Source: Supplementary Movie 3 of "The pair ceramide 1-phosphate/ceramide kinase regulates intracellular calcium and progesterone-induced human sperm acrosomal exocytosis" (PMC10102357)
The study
The authors add C1P to human sperm capacitated in vitro, and measure intracellular calcium and release of the acrosome, the secretory granule of the sperm.

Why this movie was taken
It is one of the single-cell calcium recordings. A live capacitated sperm, immobilised on poly-L-lysine-coated glass, is loaded with Fluo-3 AM, a dye that brightens when calcium rises, in medium with 2 mM CaCl2. 10 µM C1P is added during the recording; a "C1P" label is printed in the last frame, but the exact time of addition is not stated. Pseudocolour runs from black (low calcium) through to red (high). Stills in the paper label the head and midpiece. Single panel, widefield fluorescence, 40x objective; the legend gives 2 frames/s. The printed clock runs from 0 to 275 s. No scale bar is visible.

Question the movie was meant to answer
Does intracellular calcium change after C1P is added, and if so when, where in the cell and for how long?

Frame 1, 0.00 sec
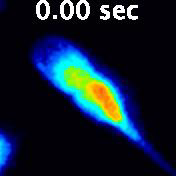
A capacitated human sperm is holding an uneven resting distribution of Fluo-3 signal, strongest in the neck and midpiece, intermediate in the posterior head, weakest toward the front of the head and faint in the thin flagellum. The front of the head carries the acrosome, a single large secretory granule capping a compact nucleus. The midpiece packs mitochondria around the base of the flagellum, and in sperm generally the neck also holds a calcium store, the redundant nuclear envelope. The wide signal flanking the midpiece core is possibly retained cytoplasm.

A sperm keeps cytosolic calcium low with pumps and exchangers. From other work, calcium entering through plasma-membrane channels or released from the acrosome and neck stores can drive acrosomal exocytosis in the head and change the flagellar beat. The experiment asks whether C1P engages these routes; with 2 mM calcium outside, both entry and store release are available.

This frame is probably the baseline before C1P. The bright midpiece does not prove higher calcium there, because single-wavelength Fluo-3 also brightens where more dye-filled cytoplasm lies, and the nucleus and acrosome leave little cytoplasm in the head. Each region's change from this starting level will therefore be the informative measure.

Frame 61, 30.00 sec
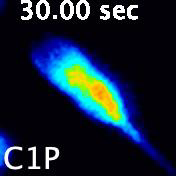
The sperm holds its calcium close to rest for these 30 seconds, with no wave or spike spreading through the head or flagellum. The "C1P" label first appears at 30 s, which probably marks the addition. That supports reading the earlier frames as baseline, and this frame is likely too early to show a response.

The baseline is not perfectly flat: Fluo-3 fades steadily in the midpiece from the first seconds, while the core of the posterior head ends slightly brighter, with some flicker on the way. The neighbouring cell's edge fades over the same 30 seconds, so bleaching or dye loss probably already lowers the signal before C1P. Something must offset that fade in the head: a slight tilt or focus shift of the tethered cell is likely, since the contour where head meets midpiece also changes a little, and a small calcium rise there is possible. The front of the head, over the acrosome, stays dim and steady. A C1P response would therefore have to exceed this drift, and a rise in both head and midpiece would be the more convincing sign.

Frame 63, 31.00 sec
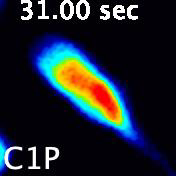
The sperm begins a rapid rise in Fluo-3 signal within a second of the C1P label, probably a calcium rise. The neck, midpiece and posterior head brighten by 30.5 s and again by 31 s. The front of the head, over the acrosome, brightens too, although it stays the dimmest part of the head. This meets the criterion set earlier, a rise in both head and midpiece. By 30.5 s most regions have covered roughly half of the step, so a starting point or travelling wave cannot be resolved at two frames per second.

A neighbouring cell brightens over the same second, as expected if a stimulus in the bath reached both cells. Mechanical disturbance during addition could do the same: the whole cell shifts slightly in these two frames, and the flagellum becomes wider as its peak dims, which points to a focus or position change more than to a calcium fall there. A uniform lamp change would not explain a brighter head beside a dimmer flagellum.

Calcium entry and store release both remain possible. The midpiece core now reaches the top of the display scale, so its further rise may be hidden. Persistence over the next seconds would favour a true response.

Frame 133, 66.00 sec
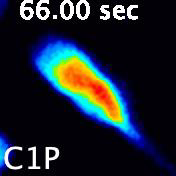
The sperm sustains its raised calcium for the next 35 seconds instead of returning promptly to rest, which favours a real response over a brief disturbance during addition, although a lasting focus change could add to the level. The regions now diverge. Fluo-3 in the midpiece falls gradually from the top of the scale, leaving the highest signal near the neck, while the posterior head holds its level and is slightly brighter around 48–55 s before easing back. The front of the head, over the acrosome, also stays clearly above its resting signal and changes little. It remains dimmer than the posterior head, with no separate burst or wave over the acrosome.

A plateau like this probably means that continuing entry or store release is nearly balanced by removal. In the midpiece, plasma-membrane pumps, exchangers and mitochondrial uptake may be gaining ground. The persistent neck maximum would suit release from the neck store, but it was bright at rest too, so it does not identify the source.

Bleaching may contribute, since the neighbouring cell also dims, but uniform bleaching alone would not spare the whole head.

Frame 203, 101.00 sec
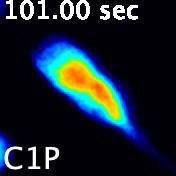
The sperm's calcium response is now waning slowly in both regions, with no second rise or oscillation. Fluo-3 falls most clearly in the neck and midpiece, where the maximum leaves the top of the scale by about 83 s and continues down. By 101 s the midpiece is already close to its starting signal, its flagellar end first, while the posterior head eases back only a little and stays well above its own. The two regions end at similar peak brightness, separated by a clearer dip at the neck.

Removal by plasma-membrane pumps, exchangers and perhaps mitochondria probably now slightly outpaces entry or store release, whose supply may itself be weakening. In human sperm, the first calcium transient after progesterone, a different stimulus, peaks within 30 s and decays over 1–2 minutes (PMC4487447), so a fall over this time would not be unusual.

Bleaching is hard to exclude, because head, midpiece and flagellum all dim together. The neighbouring cell's edge stays nearly level, but its own calcium may be changing, so it is a weak control. The front of the head fades slowly while staying above rest, with no local calcium burst there; Fluo-3 does not show whether the acrosome has been released.

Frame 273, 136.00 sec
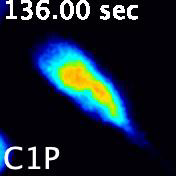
The sperm keeps lowering its calcium signal gradually, about 100 seconds after the C1P label, with no second rise or oscillation. Fluo-3 drops further in both the posterior head and the midpiece. The midpiece passes below its starting signal between about 108 and 125 s. Its high-signal zone thins most at the flagellar end, while the part nearer the neck stays brighter. The retreat toward the neck could mean weak release continues there, or simply that the thinner distal midpiece crosses the display steps first.

Calcium removal would normally only restore rest, so a midpiece below its start means bleaching, dye loss or a focus change now contributes. The posterior head now about matches the midpiece, whereas at rest the midpiece was clearly brighter, and the head remains above its own starting signal. Uniform bleaching would not change that ratio, so calcium in the head is probably still raised. The visible edge of the neighbouring cell brightens between about 103 and 120 s, so cells in this field are not simply fading together.

The front of the head and the flagellum fade slightly. A faint glow over the front half at 114–116 s also reaches the field edge on that side, so it is probably stray light from a neighbour, not an acrosomal calcium burst.

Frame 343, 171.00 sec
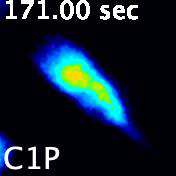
The sperm continues its slow, smooth calcium decline about 140 seconds after the C1P label, and the midpiece now falls clearly below the posterior head, reversing the resting order. Fluo-3 loses its remaining high signal along the midpiece, and by 171 s only a short, weaker strip remains close to the neck. The posterior head keeps a brighter core, although that core is also shrinking and dimming toward its starting level. Within the midpiece the end near the neck is still the brightest, but the cell's maximum has moved to the head, so continuing release from the neck store is neither shown nor excluded.

Removal may outpace supply more strongly in the midpiece, perhaps through mitochondrial uptake or local extrusion, while the head clears more slowly. The midpiece is well below its starting signal, so calcium removal alone is unlikely to account for it. Uniform bleaching would not reverse the order, but faster bleaching, dye loss from the midpiece or a slight tilt could. Bleaching probably explains part of the shared fall, since the neighbouring cell's edge dims too.

The front of the head fades to about its starting signal, with no calcium burst over the acrosome.

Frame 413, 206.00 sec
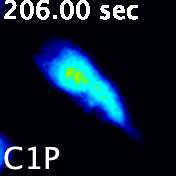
The sperm continues its smooth Fluo-3 decline, now about 175 seconds after the C1P label, with no second rise, oscillation or wave. The midpiece loses its last high signal: the strip shortens to a small spot near the neck by about 194–200 s and only flickering traces remain at 206 s. The posterior head keeps the cell's maximum, but its core dims, drops below its own starting signal from about 180 s, and shrinks to a few patches; their changing shape is probably noise around a display step, not local release sites.

Head and midpiece are now both below where they began. Removal of calcium may continue, with the head lagging, but it would normally stop at rest, so bleaching, dye loss or a focus change must carry part of this fall. The neighbouring cell's visible edge dims as well, which fits a shared loss of signal. The last midpiece spot lies near the neck, so a weak contribution from the neck store remains possible, though thicker cytoplasm there would look the same.

The front of the head and the flagellum fade further, with no calcium burst over the acrosome.

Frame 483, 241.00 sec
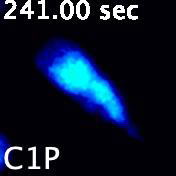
The sperm continues to lose Fluo-3 signal smoothly about 210 seconds after the C1P label, and the posterior head has almost given up its high-signal core. That core weakens from about 217 s and is a small patch by 235 s. It is still detected at 240.5 s and absent at 241 s, so it is flickering around a display step and no exact end can be set. The midpiece dims most toward the flagellum and stays brighter near the neck, while a dip again separates it from the head. Both regions now peak close to the same broad display step, so the head's lead over the midpiece is barely resolved.

Head and midpiece are both well below their starting signals, and the neighbouring cell's edge keeps dimming too. Calcium extrusion would normally only restore rest, so bleaching or dye loss probably dominates this stretch, and the slope says little about how fast the sperm clears calcium.

The front of the head fades further, with no calcium burst over the acrosome.

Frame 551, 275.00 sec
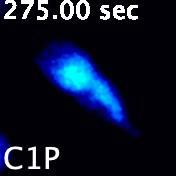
The sperm's Fluo-3 signal keeps falling smoothly through the last 34 seconds, with no second rise. The midpiece dims most, losing its remaining brighter strip near the neck by 275 s, while the posterior head keeps a shrinking bright core. The head's lead over the midpiece is therefore clearly resolved again. The head's highest-signal patch flickers back briefly up to 251 s and is not seen after that, as expected for noise around a display step.

Head, midpiece and front of the head all end well below their starting signals, and the neighbouring cell's edge ends below its own. Extrusion alone would be unlikely to do that, so bleaching or dye loss probably contributes. The late slope therefore cannot measure calcium removal.

What stands is a rise within a second of the C1P label in midpiece, posterior head and, more weakly, the front of the head, lasting at least tens of seconds. Its true duration, calcium source and any acrosome release remain unresolved, and no separate burst appears over the acrosome.

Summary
A sperm keeps cytosolic calcium low with pumps and exchangers. Calcium can rise by entry from the medium or by release from stores in the neck and acrosome. From other work, it can drive acrosomal exocytosis and alter the flagellar beat. From 0 to 30 s this sperm stayed near rest, with Fluo-3 brightest in the midpiece, weaker in the posterior head and dim over the acrosome; the midpiece and a neighbouring cell were already fading slowly. The C1P label appeared at 30 s, and by 31 s the midpiece, posterior head and, more weakly, the front of the head had brightened together. The midpiece then declined gradually and passed its starting signal at about 108–125 s. The head held a plateau to about 66 s and fell slowly, the front reaching its starting signal by about 165–171 s and the posterior head by about 180 s. All regions kept dimming to 275 s. Removal of calcium probably explains part of the fall, but dropping below rest implies bleaching, dye loss or focus drift as well.

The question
The movie answers partly. Fluo-3 rises within a second of the C1P label, in midpiece and head together (0 and 31 s), including a smaller rise at the front of the head without a separate burst over the acrosome. The label probably marks addition, but there is no vehicle control. Two other cells from the same experiment step up in the same two frames, so a stimulus or a disturbance reached them all at once; a slight jump in this cell's position and a blurred flagellum at that moment make a disturbance hard to exclude. One of those cells rises again, much further, from about 40 s, which the initial disturbance would not easily explain. Head signal stays above rest for about 150 s after the label, and midpiece signal for about 80–95 s. Because the late signal undershoots rest, these are not true durations of the calcium rise; fading could make them too short and a focus change could bias them. Neither the calcium source nor acrosome release can be read here.

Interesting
The posterior head overtakes the midpiece, reversing their resting order (0 versus 171 and 275 s), and the same reversal occurs in the other two cells. The midpiece may clear calcium faster or lose dye faster. Mitochondrial uptake would lower the signal only if the dye there is mainly cytosolic; in permeabilised human sperm, midpiece Fluo-3 has been read as mitochondrial calcium and did not change (PMC4156617). The reversal is clear; the cause is uncertain. A ratiometric dye, with and without mitochondrial uptake inhibitors, would separate these.

The flank beside the midpiece, possibly retained cytoplasm, brightens with the core at 31 s but loses most of its signal by 206 s while the midpiece core remains visible. It could be shrinking, extruding calcium or leaking dye, or the cell could be tilting. My confidence in a biological cause is low. A calcium-insensitive volume dye and a membrane label would test it.

The flagellum's peak dims as the head and midpiece brighten at 31 s, and the flagellum is nearly lost by 206 s. It also becomes wider at 31 s, so a focus shift is more likely than a local calcium fall. Whether the rise reaches it cannot be told. Fast imaging through several focal planes, with a calcium-insensitive reference dye and vehicle control, would decide.

